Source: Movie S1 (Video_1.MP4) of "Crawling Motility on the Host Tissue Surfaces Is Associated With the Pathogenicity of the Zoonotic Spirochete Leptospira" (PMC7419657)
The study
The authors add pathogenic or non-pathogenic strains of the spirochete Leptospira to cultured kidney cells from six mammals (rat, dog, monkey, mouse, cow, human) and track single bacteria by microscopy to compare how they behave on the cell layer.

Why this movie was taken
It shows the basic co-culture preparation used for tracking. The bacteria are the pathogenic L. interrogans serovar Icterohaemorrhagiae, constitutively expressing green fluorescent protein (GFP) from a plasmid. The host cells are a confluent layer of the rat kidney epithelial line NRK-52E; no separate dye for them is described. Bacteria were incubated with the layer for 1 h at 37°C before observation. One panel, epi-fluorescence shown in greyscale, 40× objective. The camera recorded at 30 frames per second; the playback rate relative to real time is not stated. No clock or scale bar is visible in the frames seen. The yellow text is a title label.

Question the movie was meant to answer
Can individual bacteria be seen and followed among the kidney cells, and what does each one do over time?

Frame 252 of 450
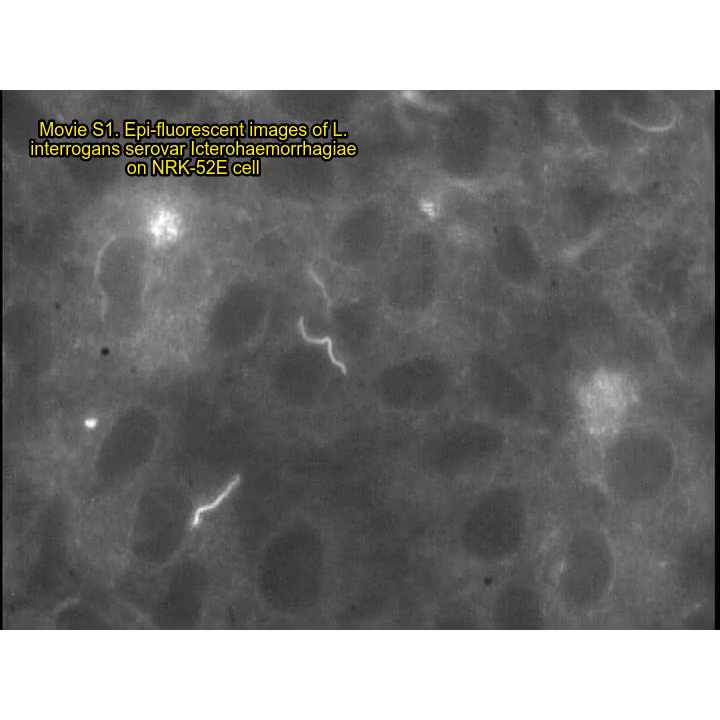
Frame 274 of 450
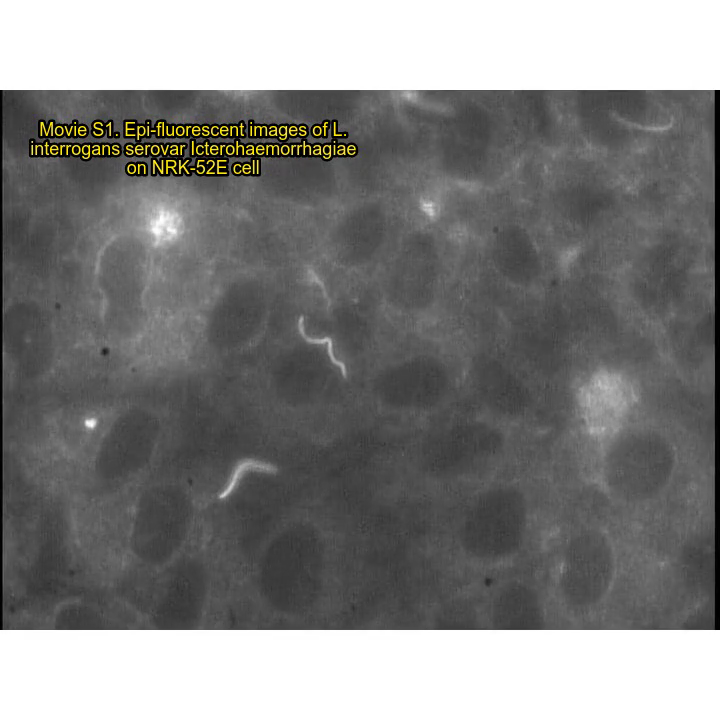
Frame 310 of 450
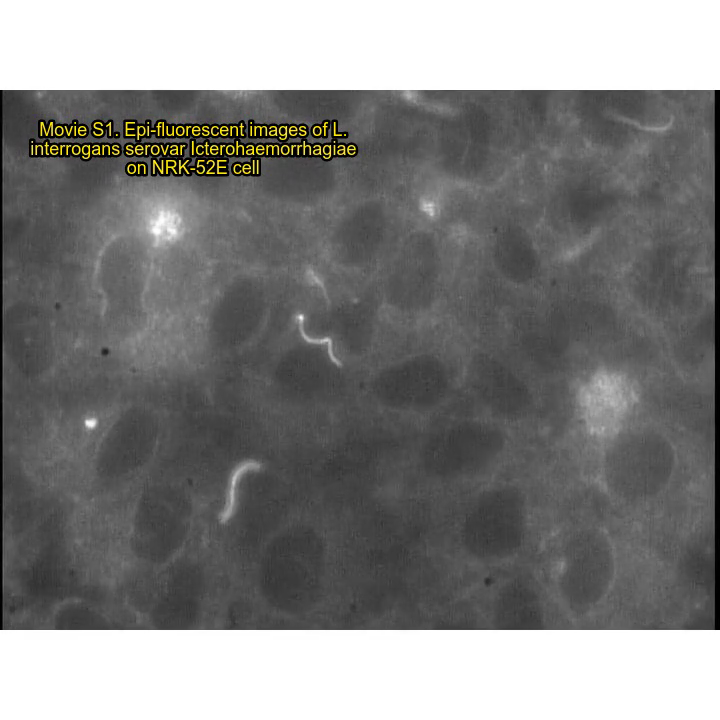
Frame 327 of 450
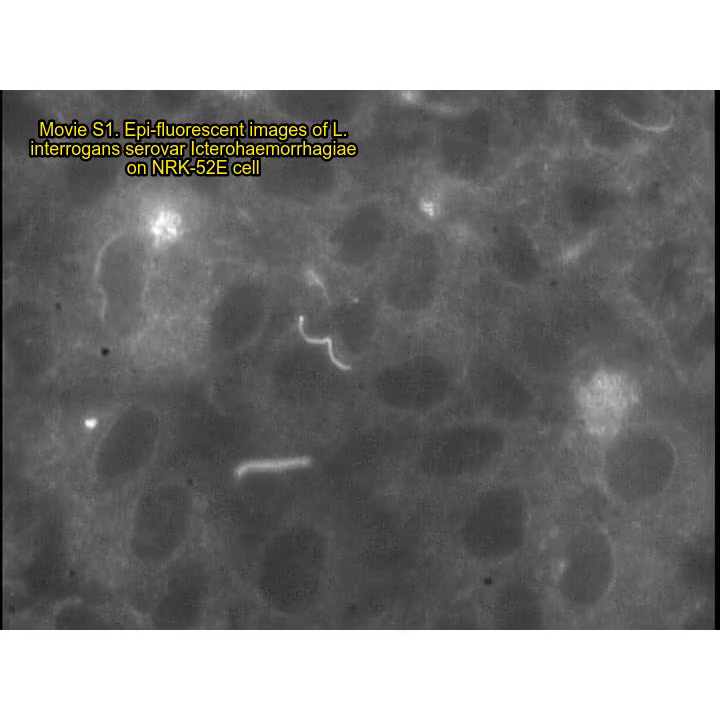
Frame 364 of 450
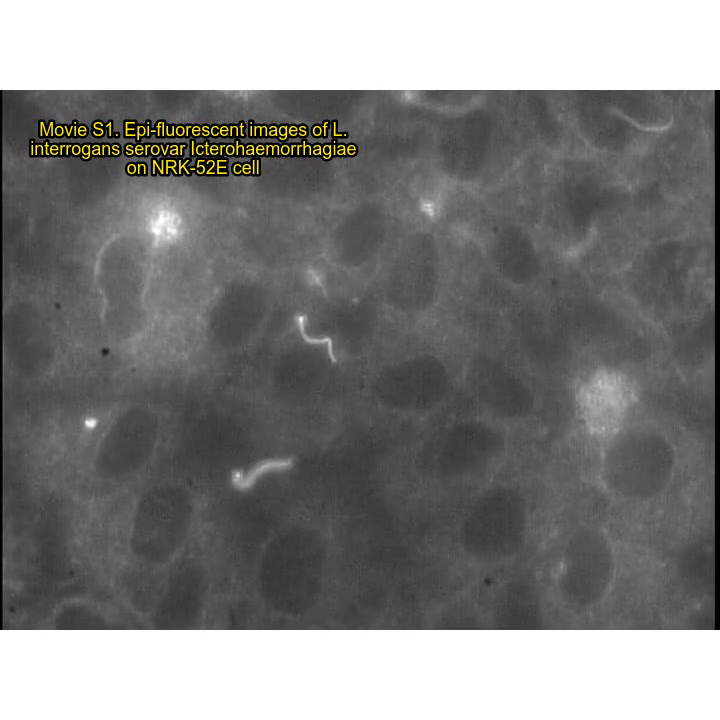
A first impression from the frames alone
The curved bacterium threads its whole body through one fixed point and comes out blurred on the other side. Seen: the tip stops at one spot, becomes a compact bright point (283-310, again by 364), then the front emerges on the other side as a broad arm while the rear stays thin and sharp. The bright apex keeps its position during forward feeding, a backward slip (435) and final passage, and the body is almost entirely on the new side at 450. A bright fixed apex joining a sharp arm to a blurred arm fits a body running steeply along the line of sight there. Inference: this may be a step, groove or gap between cells through which the cell changes height. Known from other work: leptospires can cross epithelial layers. The movie does not show crossing, and a single adhesive site with a folded, gyrating front remains possible.

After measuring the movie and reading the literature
Bacterium threads through one fixed point, changing focus
In one film of rat kidney cells, one corkscrew-shaped bacterium stopped with its tip at a single spot and then slid nearly its whole body through it, coming out blurred as if at another height, but the film cannot show whether the spot is a gap, a bump or just a sticky point.

What the spot is cannot be tested here: there is no depth stack, membrane label or outside-only stain. What follows is one event, seen in 1 of 6 bacteria examined.

The observation holds. A GFP leptospire on rat kidney cells creeps along a kinked path. Its tip reaches one spot at about frame 243 and stays for about 120 frames, while the rear moves forward, slips back and moves forward again. From about 370 an arm comes out on the other side, lengthens, slips back once near 430, and by 450 the rear end has reached the spot. The spot moves less than one pixel.

A change of height is well supported but inferred. The old arm is about 5 px wide while the new arm is 11-14 px wide in the same frames, and stationary structures keep their sharpness. The spot gains a halo as the rear advances and loses much of it on the first back-slip, with ring-like halos by eye. A faint streak precedes the arm. Some measurements do not fit neatly. At frame 350 the spot is bright although the rear is still back; the early streak is within baseline scatter; the body does not clearly shorten; fluorescence is lowest during the halt, unexplained. The arm's far end is sharp again by 450, so "blurred" describes most, not all, of the passage.

The cause is open. The old-side body keeps to its kinks, as in a groove, but path-following also occurs in open crawling (Movie 2), and this cell earlier slid through another fixed arc. In the main movie, one neighbour draws back into a blurred cloud and returns, and a third bacterium turns broad with no apex. I favour a crawling cell leaving the focal plane at an adhesive or topographic site (55%); a gap is possible (20%). A pinned, swinging front is close behind (19%): Movie 3 cells swing this way with mostly narrow arms, though one broadens at frames 350 and 385. Neither other movie shows the full event, and both use another serovar and host.

The paper does not report it. Fig 2B is an earlier still; Fig 4B's dipping bacteria are a model; Fig 2C has an unremarked terminal ring. The nearest paper opened shows Leptospira probing and then entering agar; Borrelia in vessels is similar with real depth. What is left as new is one live example on kidney cells.

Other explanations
1) Passage through a gap, groove or tunnel in the cell layer, about 20%. For: fixed point, steep turn, rail-like track, probing for about 120 frames. Against: no visible border at the apex, no label, unknown sign of defocus; following its own path is also seen in open crawling (Movie 2).
2) One adhesive site with a folded, gyrating front at about the same height, about 19%. For: leptospires gyrate at their ends; Movie 3 cells swing one end about a point, and the horizontal one broadens at 350 and 385 (95th percentile of its 90th-percentile width is 10 px). Against: Movie 3 arms are mostly as narrow as the pinned part (median 6 px, peak ratio at most 1.3), while here the arm is 2-2.5 times wider for about 70 frames and the apex carries rings. Pixel scales of the two movies were not matched.
3) Two overlapping bacteria, about 4%. For: the fluorescence in the mask rises. Against: rear loss matches front gain continuously.
4) Focus, drift or display artefact, about 2%. Against: both widths coexist and static features stay sharp; compression gives keyframe steps only.

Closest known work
Nearest: PMC7434897 (opened, passages). Leptospira at a liquid-agar border insert one end, reverse often and then penetrate. Same: end-first probing, back-and-forth, then passage. Differs: agar, in the plane, no host cells, no fixed bright apex. Left as new: one live example of such feeding through a fixed point on a kidney-cell layer, with a change of focus.
PMC2408724 (opened, passages): Borrelia in mouse venules, 3D; partly embedded, mostly at junctions, escaping end-first with reciprocal movement. Differs: genus, vessel, real depth data.
PMC11792520 (opened, passages): Borrelia entry points across the endothelial surface rather than at junctions.
PMC8837006 (opened, passages): review; crawling towards junctions as a hypothesis.
PMC6030750 (opened, passages): mouse kidney tissue; cites Barocchi 2002 for rapid crossing of MDCK layers (not opened).
PMC10545952, PMC12604759 (search openings only): junction disruption by L. interrogans.
No live record of one leptospire doing this on epithelial cells was found in the searches; they cover openly licensed titles and abstracts only.

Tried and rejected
Total fluorescence as a depth measure: 44-76k over the movie, not specific to the event. Skeleton length: spurs made it noisy, replaced by the track kymograph. Automated width in Movie 2: failed on cell background, so judged by eye. A cell border at the apex: none recognised, but no membrane label, so this is not evidence of absence. Global focus change: rejected. The site as unique: rejected, since frames 1-200 show an earlier fixed arc. A 1-2 um height estimate from blur width: dropped as uncalibrated.

